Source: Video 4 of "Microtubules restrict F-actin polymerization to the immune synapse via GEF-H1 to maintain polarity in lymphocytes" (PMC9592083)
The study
The authors capture mouse B lymphoma cells (IIA1.6) and antigen-coated oil droplets together in microfluidic traps, film the cells from first contact, and test what the actin and microtubule cytoskeletons do as the synapse forms. The droplet, coated with F(ab')2 anti-mouse IgG that binds the B cell receptor, stands in for an antigen-presenting cell.

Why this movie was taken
It compares a control cell (left, DMSO) with a cell treated with latrunculin A, which blocks actin polymerization (right, LatA; 2 µM, 1 h before and throughout). SiRTubulin labels microtubules and is used to find the centrosome; Hoechst labels the nucleus; fluorescent streptavidin marks antigen on the droplet. The colours are not stated for the movie; they appear to be magenta, cyan and yellow respectively. Spinning-disk confocal stacks (21 planes, 0.7 µm apart) were taken every 30 s. The first frame shows droplets alone; the printed clock, apparently min:s, ends at 30:00. The scale bar is probably 5 µm, as in the matching figure.

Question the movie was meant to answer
How do the centrosome and nucleus sit relative to the droplet over time, and does blocking actin polymerization make any difference?

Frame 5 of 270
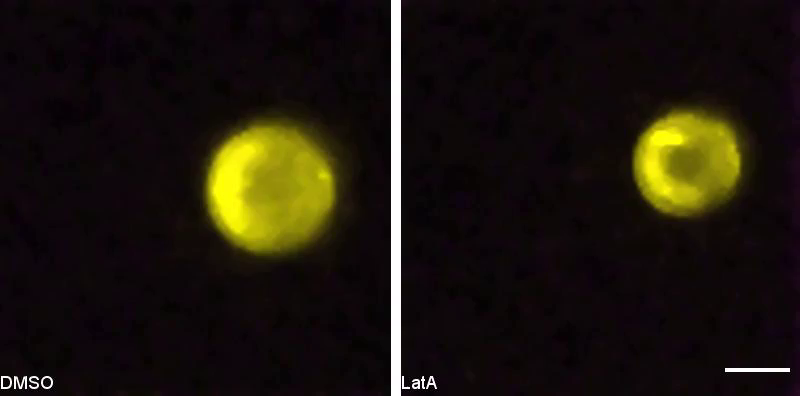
A B lymphocyte gathers antigen through an immune synapse, the contact it builds with an antigen-bearing surface. Its B cell receptors bind the antigen and signal inward, and in earlier work on lymphocytes actin remodels at the contact while the centrosome, the hub of the microtubules, is drawn toward it. That polarity brings lysosomes and other vesicles to the synapse, where they can help extract antigen [PMC6401660]. The nucleus fills much of a lymphocyte, so the centrosome probably cannot take its place without the nucleus shifting too. Latrunculin A sequesters actin monomers, so the treated cell tests whether this reorganization needs actin polymerization, with SiRTubulin and Hoechst reporting centrosome and nucleus.

For now, neither synapse exists. Each trap holds only its antigen-coated droplet, roughly 10 µm across on the control side and 8 µm on the LatA side, and no microtubule or nuclear signal marks a cell. The streptavidin signal is already uneven, with a crescent on one side of each droplet about 1.5 times as bright as the opposite side. With no cell present, receptors cannot have gathered that antigen; it probably reflects uneven coating or how the droplet is imaged. Later antigen enrichment must therefore be judged against this baseline, at the contact itself.

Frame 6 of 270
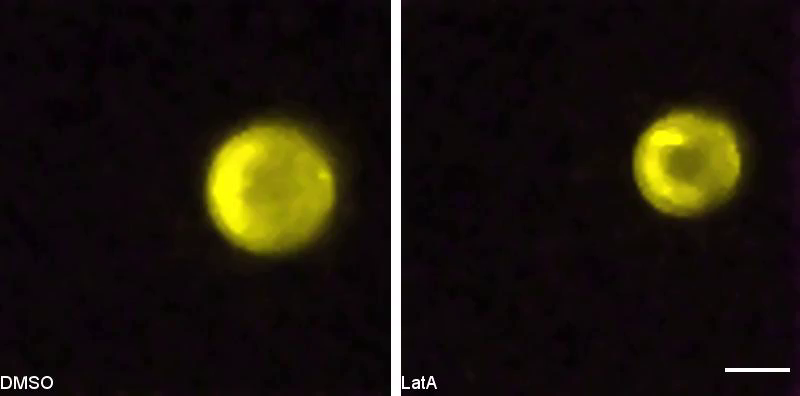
No B cell has reached either droplet, so receptor engagement and synapse formation have not begun in the control or the latrunculin A trap. Neither SiRTubulin nor Hoechst marks a cell beside the antigen, and the streptavidin pattern on both droplets is unchanged, including the brighter crescent. That fits the earlier reading that the crescent belongs to the droplet or its imaging rather than to receptors gathering antigen.

The stillness says little about how stable the antigen coat is: 270 frames cover about 30 min sampled every 30 s, so neighbouring frames are probably often repeats of one time point.

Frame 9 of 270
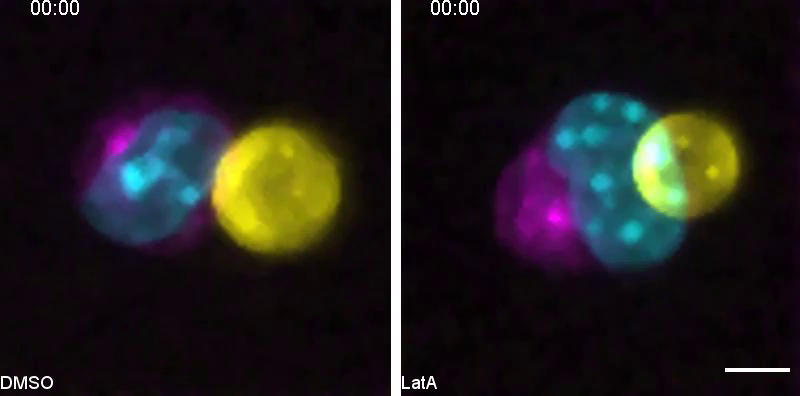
Both B cells have now reached their antigen, and the clock starts at 00:00, so receptors can begin binding F(ab')2 at the contact. Neither cell is yet polarized for a synapse: in both, the brightest SiRTubulin focus, presumably the centrosome, lies on the far side of the nucleus, roughly 7 µm from the droplet's near edge. The Hoechst-stained nucleus sits between them, so in each cell it probably has to turn or move aside before the centrosome can dock. The similar starting arrangement makes this a fair comparison. The trap probably brought each cell to its droplet, so contact in the LatA cell says little about whether actin is needed for it.

The LatA nucleus is elongated and slightly indented on its centrosome side, but one cell cannot tie that shape to the drug. Its bright chromocentres, the compact heterochromatin of mouse nuclei, could help reveal rotation. Its overlap with the droplet is probably projection through depth, and the bright zone there adds Hoechst to the earlier crescent, so it is not evidence of antigen gathering. The control cell has landed on the side of its droplet where the crescent already was, so brightness at that contact is not enrichment either.

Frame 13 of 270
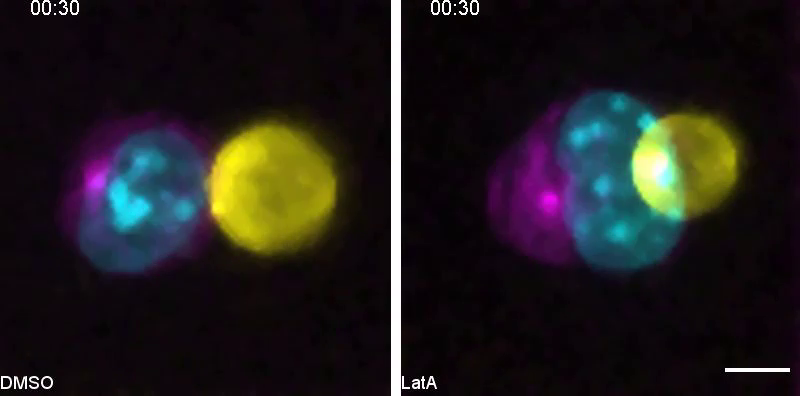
Neither B cell has polarized toward its antigen in these first 30 s, so any receptor signalling has not yet visibly drawn the centrosome in. In the control, the SiRTubulin focus now lies nearer 9 µm than 7 µm from the droplet's near edge, but the nucleus has shifted in much the same direction. Most of this is therefore probably the whole cell resettling in its trap. The control nucleus has also become rounder, losing its shallow notch beside the centrosome, and its chromocentres have changed arrangement, consistent with slight rotation or reshaping.

The LatA centrosome stays behind a nucleus whose indentation and chromocentre pattern largely persist, while the microtubule-rich cytoplasm around it changes outline. Blocking actin polymerization has thus not frozen this cell's shape.

A small streptavidin spot brightens at the control contact. It could be early antigen clustering, but this droplet carried spots elsewhere before, so it must persist or grow to count.

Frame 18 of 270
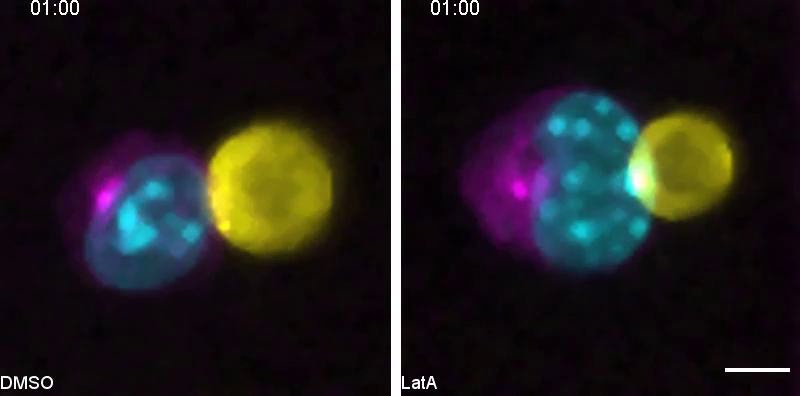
Neither B cell has polarized by one minute: each centrosome still lies behind or beside its nucleus, away from the antigen. In the control, the nucleus slides sideways by nearly 2 µm, off the line facing the droplet. The SiRTubulin focus goes with it and ends about 8 µm from the droplet's near edge. Because the chromocentres keep their arrangement, the two organelles are probably being carried together as the cell resettles or rolls, rather than the centrosome being pulled past the nucleus. The shift could still help open a path for it.

The LatA cell shifts about 2 µm outward as a unit, taking its centrosome to roughly 8.5 µm from the droplet. Its nuclear overlap with the droplet shrinks, and the bright zone shrinks with it around a chromocentre, supporting projection over antigen gathering. The nucleus now looks more bilobed, though turning could produce that outline.

The control streptavidin spot persists but has moved along the droplet without clearly growing, so antigen clustering remains unproven.

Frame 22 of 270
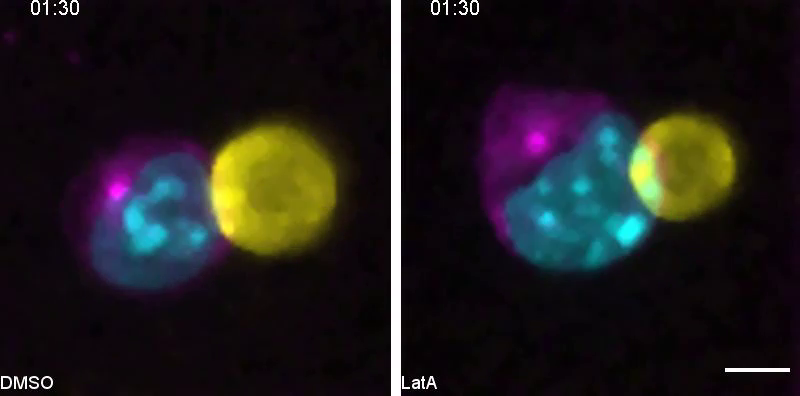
The LatA B cell has turned itself about within 30 s, rotating the line from nucleus to centrosome by more than 50° and taking the centrosome from directly behind the nucleus to beside it. The SiRTubulin focus travels about 4 µm, mostly sideways, and ends only about 1 µm nearer the antigen, at roughly 7.5 µm, so it has not docked. The microtubule-rich cytoplasm swings round with it, and the nucleus tilts and changes outline with a new chromocentre arrangement. This looks more like the cell rolling than the centrosome passing a stationary nucleus, although microtubule pulling could contribute, and no membrane marker separates the two. Either way, the turn occurred with actin polymerization blocked.

The control centrosome and nucleus shift only slightly together, leaving the centrosome behind, about 7 µm away.

Streptavidin at the control contact looks somewhat broader and patchier, possibly early antigen clustering, but the change is small. The intense LatA contact spot fades as the chromocentres rearrange, again favouring Hoechst overlap.

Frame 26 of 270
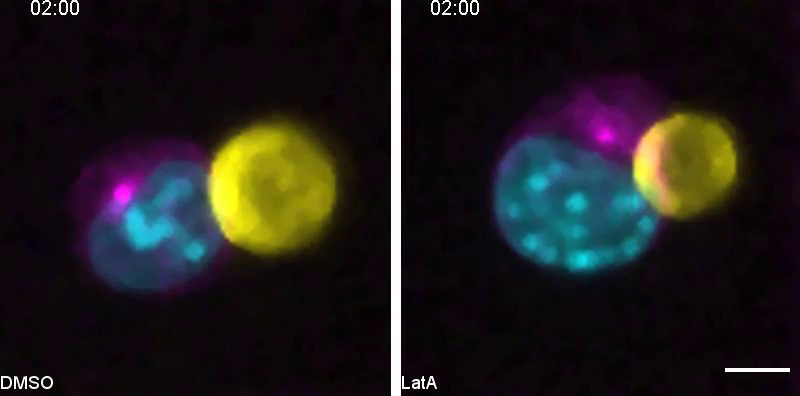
The LatA B cell has brought its centrosome close to the antigen, within two minutes of contact and with actin polymerization blocked. The SiRTubulin focus travels about 5 µm in 30 s, leaving it roughly 2.5 µm from the droplet's near edge. The nuclear lobe that stood between them has gone. The nucleus is now rounder, lies beside the centrosome and shows a new chromocentre pattern, while its centre shifts only about 1 µm.

The line from nucleus to centrosome swings another 60° or so in the same sense as before. Cell rolling or joint turning of the two organelles could explain this, but the turn's bias toward antigen makes microtubule pulling, probably by dynein, more plausible than it was. Stable docking still has to be shown.

The control remains unpolarized, with its centrosome about 7 µm away. Its contact patches of streptavidin have smoothed out, weakening the case for early clustering. On the LatA side, the overlap brightness largely disappears as the nucleus withdraws, supporting Hoechst projection.

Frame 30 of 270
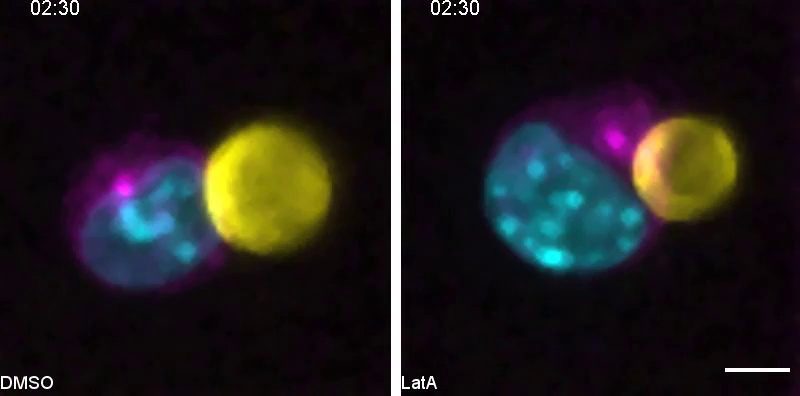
The LatA B cell keeps its centrosome at the antigen and edges it closer, so the polarization seen at 2:00 was not a momentary pass, although one more time point does not establish stable docking. The SiRTubulin focus now lies about 2 µm from the droplet's near edge, down from 2.5 µm. The chromocentres largely keep their arrangement and turn by roughly 15–20°, in the same sense and by about the same amount as the line from nucleus to centrosome. Over this step the two organelles therefore probably rotate together, through whole-cell rolling or mechanical coupling. Microtubule pulling on the centrosome could still drive that turn without actin polymerization.

The LatA nucleus also draws back about 1 µm and flattens on the side facing centrosome and droplet, leaving a microtubule-rich space there.

The control remains unpolarized: its centrosome is still over 6 µm away, and the nucleus still touches the droplet. Streptavidin at its contact shows no persistent cluster.

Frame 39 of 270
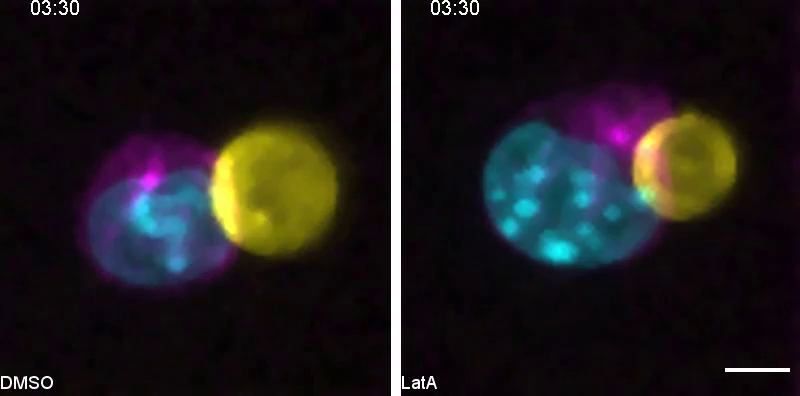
The control B cell has begun to turn toward its antigen. Its centrosome is still over 6 µm from the droplet's near edge at 3:00, then advances to about 4.4 µm by 3:30. From 2:30 to 3:30 the nucleus-to-centrosome line and the chromocentre pattern both rotate roughly 25° the same way, so nucleus and centrosome probably turn together. The nuclear lobe facing the droplet swings aside, leaving microtubule-rich cytoplasm against part of the contact. Pulling on the centrosome or rolling of the cell could drive this.

Streptavidin along the control contact rim holds its brightness at 3:00 and 3:30 while the rest of the droplet dims, so the contact is now nearly twice as bright as the far side, against 1.5 times on the bare droplet. This is the best sign so far of receptors gathering antigen, although the droplet may also have turned.

The LatA centrosome stays about 1.5–2 µm from the antigen, so close positioning now spans four time points without normal actin polymerization. Its nucleus becomes more indented beside the centrosome, while another lobe extends back to the droplet. The nucleus has thus not steadily withdrawn, and the chromocentre overlapping the droplet there should not be counted as antigen.

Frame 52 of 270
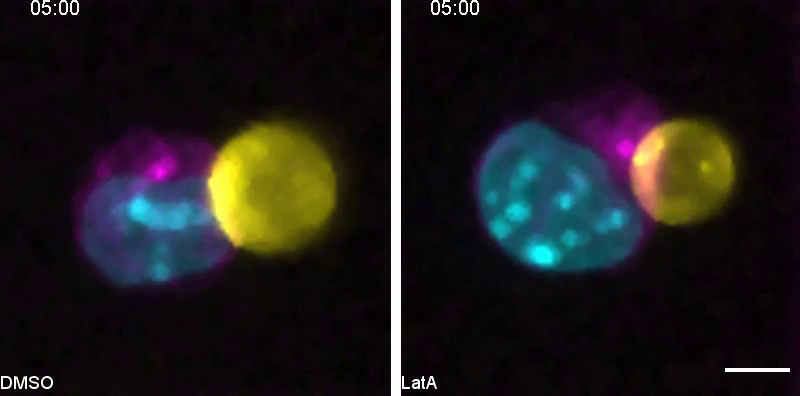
The LatA B cell holds its centrosome at the antigen while the nucleus clears the site, so it can sustain polarization with actin polymerization blocked. The SiRTubulin focus wavers between about 1 and 1.5 µm from the droplet and ends near 0.7 µm at 5:00. That suggests a flexible tether, probably microtubules pulled from the contact, rather than a rigid anchor. The nuclear lobe stays at the droplet until 4:30, then withdraws by 5:00. The indented side straightens, leaving a microtubule-rich gap.

The control polarizes more slowly. Its centrosome hardly advances until 4:30, then moves from about 4.3 to 3.7 µm, while the nucleus still touches the droplet. The focus looks elongated at 5:00, perhaps two centrioles resolved or merely a tilt. The line to the centrosome turns about 9° in that last step and the chromocentres about 7° the same way, so the two organelles are probably still turning together rather than sliding past each other.

Streptavidin at the control contact stays about twice as bright as the far side. The bright zone looks broader from 4:00, but the whole droplet brightens with it, so this alone does not show more gathering, and the original crescent could have turned there. LatA contact patches at 4:00 do not persist.

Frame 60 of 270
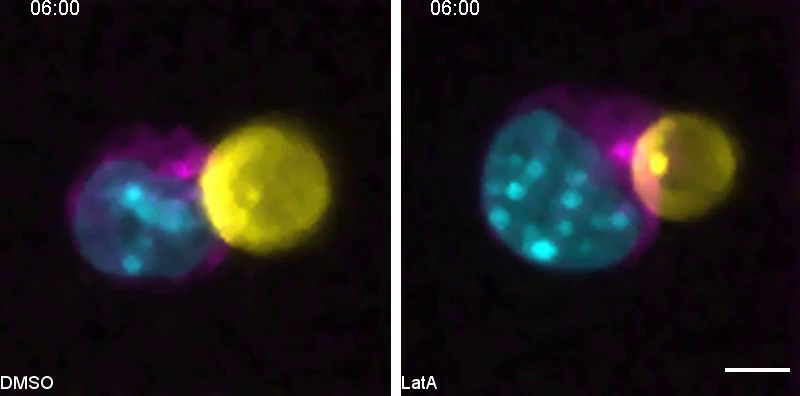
The control B cell now brings its centrosome to the antigen, mostly in one quick step. The SiRTubulin focus waits about 3.5 µm from the droplet through 5:30, then closes to roughly 1.5 µm by 6:00, with only a small part of the gain coming from the droplet shifting inward. Its line from the nucleus swings about 30° in that step, while the chromocentres turn only about 10° the same way. The centrosome therefore clearly outpaces the nucleus for the first time, favouring microtubule pulling, probably by dynein, over simple cell rolling. The nuclear lobe facing the droplet retracts and the nucleus rounds up, perhaps opening the path or yielding to the same forces.

The LatA centrosome holds near 1 µm, its nucleus little changed, so polarity persists without normal actin polymerization.

Streptavidin stays bright along the control contact. A LatA spot brightens there, then shifts about 1 µm across the droplet, so clustering and droplet rotation both remain possible.

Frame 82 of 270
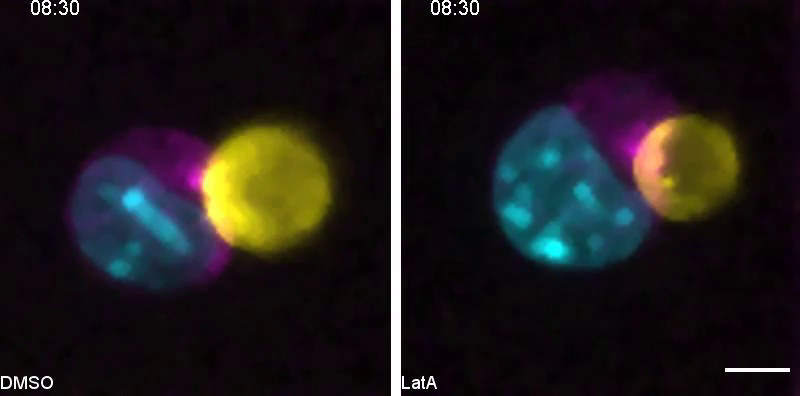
Both B cells now settle their centrosomes against the antigen, reaching a similar polarized layout with or without normal actin polymerization. The control centrosome was not yet anchored at 6:00: it slips back to about 2 µm from the droplet at 6:30, hovers near 1.3 µm, then closes to about 0.8 µm by 8:30. The LatA centrosome also drifts out, to about 1.8 µm at 7:00, before returning almost to the droplet's edge. This recoil and recovery fits microtubules pulling against an elastic load, probably through dynein at the contact.

Each nucleus yields space beside the synapse. In the control, the elongated chromocentre bar turns about 10° as the nucleus tilts, the line to the centrosome turning the same way, though part still borders the droplet. The LatA nucleus straightens along that side while its chromocentres largely keep their pattern, favouring reshaping over large rotation.

The bright LatA streptavidin spot vanishes by 6:30 and later ones are fleeting, so they do not show stable antigen clustering. The control's bright contact crescent persists without clearly growing.

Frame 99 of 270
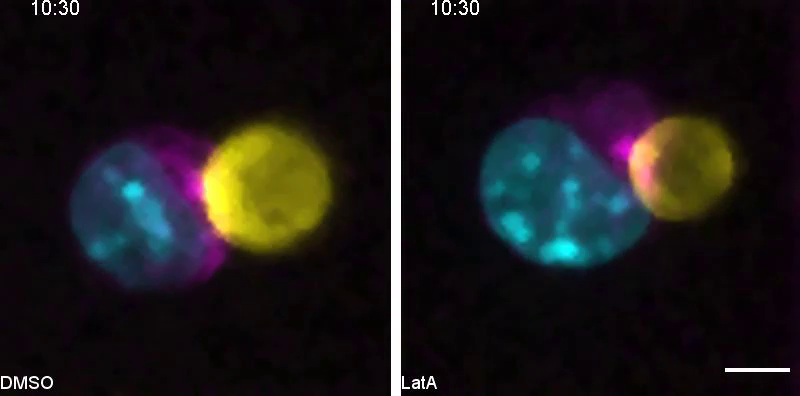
Both B cells hold their centrosomes against the antigen for another two minutes, so polarity has shifted from being established to being maintained, even without normal actin polymerization. In each, the SiRTubulin focus stays within about 1 µm of the droplet, consistent with continued microtubule tethering at the contact.

The nuclei remain mobile. The control nucleus turns, its chromocentre bar rotating about 15° and mostly by 10:30, as its lower lobe withdraws from the droplet. A microtubule-rich strip now lines more of the contact, probably clearing space for vesicle delivery. The LatA nucleus rotates roughly 15° as a unit while its line to the centrosome swings only about 5°, suggesting loose coupling between the two. A lobe still borders the droplet beside the docked centrosome, so its clearance there is incomplete.

The control antigen crescent persists. A LatA streptavidin spot flares next to the centrosome from 9:00 to 10:00 but is diffuse by 10:30, so it is not a stable cluster.

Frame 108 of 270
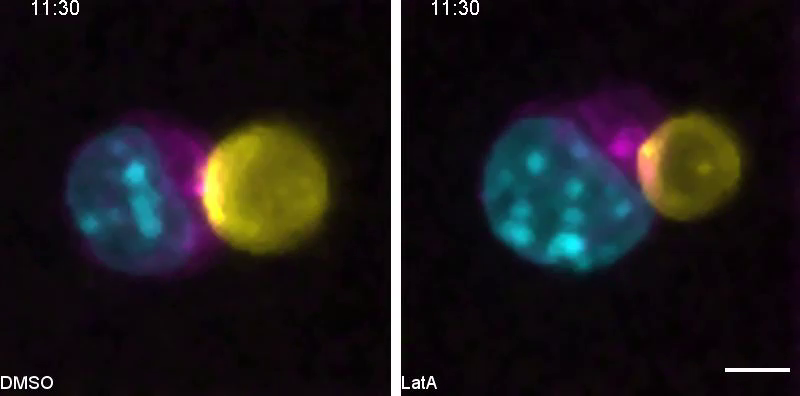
The control B cell now swings its nucleus into line behind the docked centrosome, refining a polarity already in place. The centrosome stays within about 0.5 µm of the antigen while the nuclear centre moves more than 1 µm. Mostly between 11:00 and 11:30, the chromocentre bar and the line from nucleus to centrosome turn about 15° in the same sense. The nucleus therefore probably pivots around a centrosome tethered at the synapse, with the two mechanically coupled, although rolling of the whole cell about its contact would look similar. Microtubule-rich cytoplasm now separates most of the nucleus from the contact.

The LatA cell keeps its polarity but slackens slightly: by 11:00 its centrosome sits about 1.2 µm from the droplet, within its earlier wavering. Its chromocentres largely hold their pattern, and a lobe still touches the droplet.

Streptavidin narrows into a sharper band along the control contact at 11:00 and 11:30, fitting antigen gathering, though droplet rotation remains possible. The LatA contact side brightens only modestly, and another spot appears away from the contact.

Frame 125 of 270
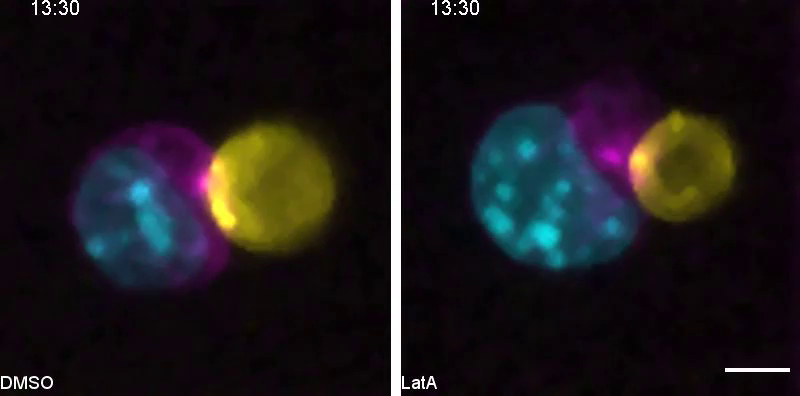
Both B cells keep their centrosomes tethered at the antigen while their nuclei stay mobile. The control centrosome stays about 0.4 µm from the droplet, but mostly between 12:00 and 13:00 the nucleus slides about 1.3 µm sideways, out of line with centrosome and antigen. Since 11:30 the nucleus-to-centrosome line has turned about 15°, while the chromocentres have turned only about 5° the same way. The nucleus therefore seems to slide past the docked centrosome more than it pivots with it, so their coupling is loose. The alignment I called refinement at 11:30 was probably a passing swing.

The LatA centrosome remains roughly 1–1.6 µm away. From 12:30 its nucleus becomes bean-shaped, indented toward the centrosome, as the lobe by the droplet draws back slightly. Chromocentre spacing changes unevenly, so this is at least partly deformation, perhaps microtubule forces on the nucleus without normal actin polymerization. A groove beside the centrosome is also normal in this B cell line [PMC8863768], so the drug need not have made it.

Streptavidin stays concentrated at the control contact and becomes patchier. A LatA contact spot now lasts through 13:30 while spots elsewhere shift, the best hint yet of antigen held there, though its identity is uncertain.

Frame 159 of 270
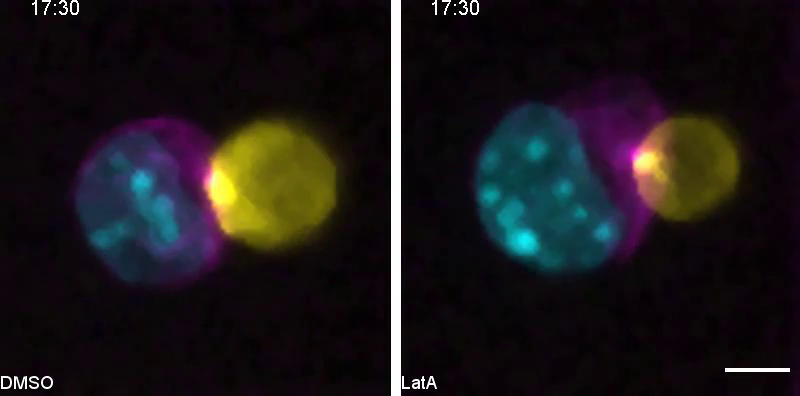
The LatA B cell now docks its centrosome fully at the antigen, so a complete layout is reachable with actin polymerization blocked. The SiRTubulin focus recoils to about 1.8 µm from the droplet at 15:30, closes to about 0.9 µm by 16:00, slips slightly at 16:30 and nearly reaches the edge by 17:30, again fitting elastic microtubule pulling. Between 14:30 and 16:00 its nucleus turns, totalling roughly 15° by 17:30, and the line to the centrosome follows the same way. The lobe clears the droplet, and microtubule-rich cytoplasm extends along the contact.

The control stays docked within about 0.5 µm, while its nucleus drifts more than 0.5 µm back toward alignment with little rotation.

Streptavidin condenses beside both centrosomes by 17:30, probably as receptors gather antigen. The control's contact band becomes a compact bright patch. The LatA contact spot I highlighted at 13:30 dissolves into a diffuse band, but one seen from 16:00 persists and brightens as spots elsewhere disappear. Its brightest part reaches about three times the far side of the droplet, against about 1.9 times on the bare droplet, and the rise is in streptavidin itself rather than overlapping SiRTubulin. Droplet rotation remains possible.

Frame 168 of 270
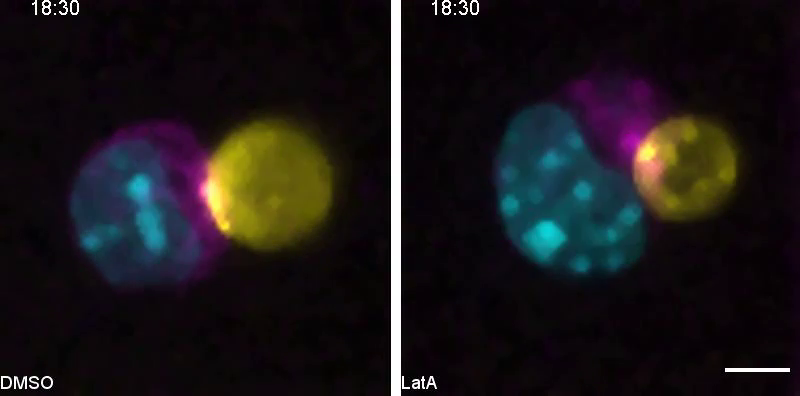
The LatA nucleus slides back against the antigen while its centrosome stays docked, so the full layout I described at 17:30 was reached but not held. Mostly between 18:00 and 18:30, the nucleus shifts about 1.5 µm toward the droplet. Its lobe refills the lower contact, displacing the microtubule-rich strip, and it becomes indented toward the centrosome. Familiar chromocentres barely rotate in-plane, but others appear in the lobe, suggesting tilting or reshaping. The SiRTubulin focus moves about 1 µm along the droplet yet stays within 1 µm of it, so centrosome tethering outlasts nuclear clearance.

The control centrosome stays docked. Its nucleus retreats slightly, its chromocentre bar turning roughly 10°, and microtubule-rich cytoplasm keeps separating it from the contact.

Streptavidin changes its pattern at both contacts but keeps its enrichment. The control's compact patch thins into a contact rim still about 2.2 times as bright as the far side. The LatA spot softens only slightly, and spots return elsewhere on that droplet, where receptors probably cannot reach. The compact patches therefore come and go while antigen stays concentrated at the contacts, though droplet rotation or redistribution of the coat remains possible.

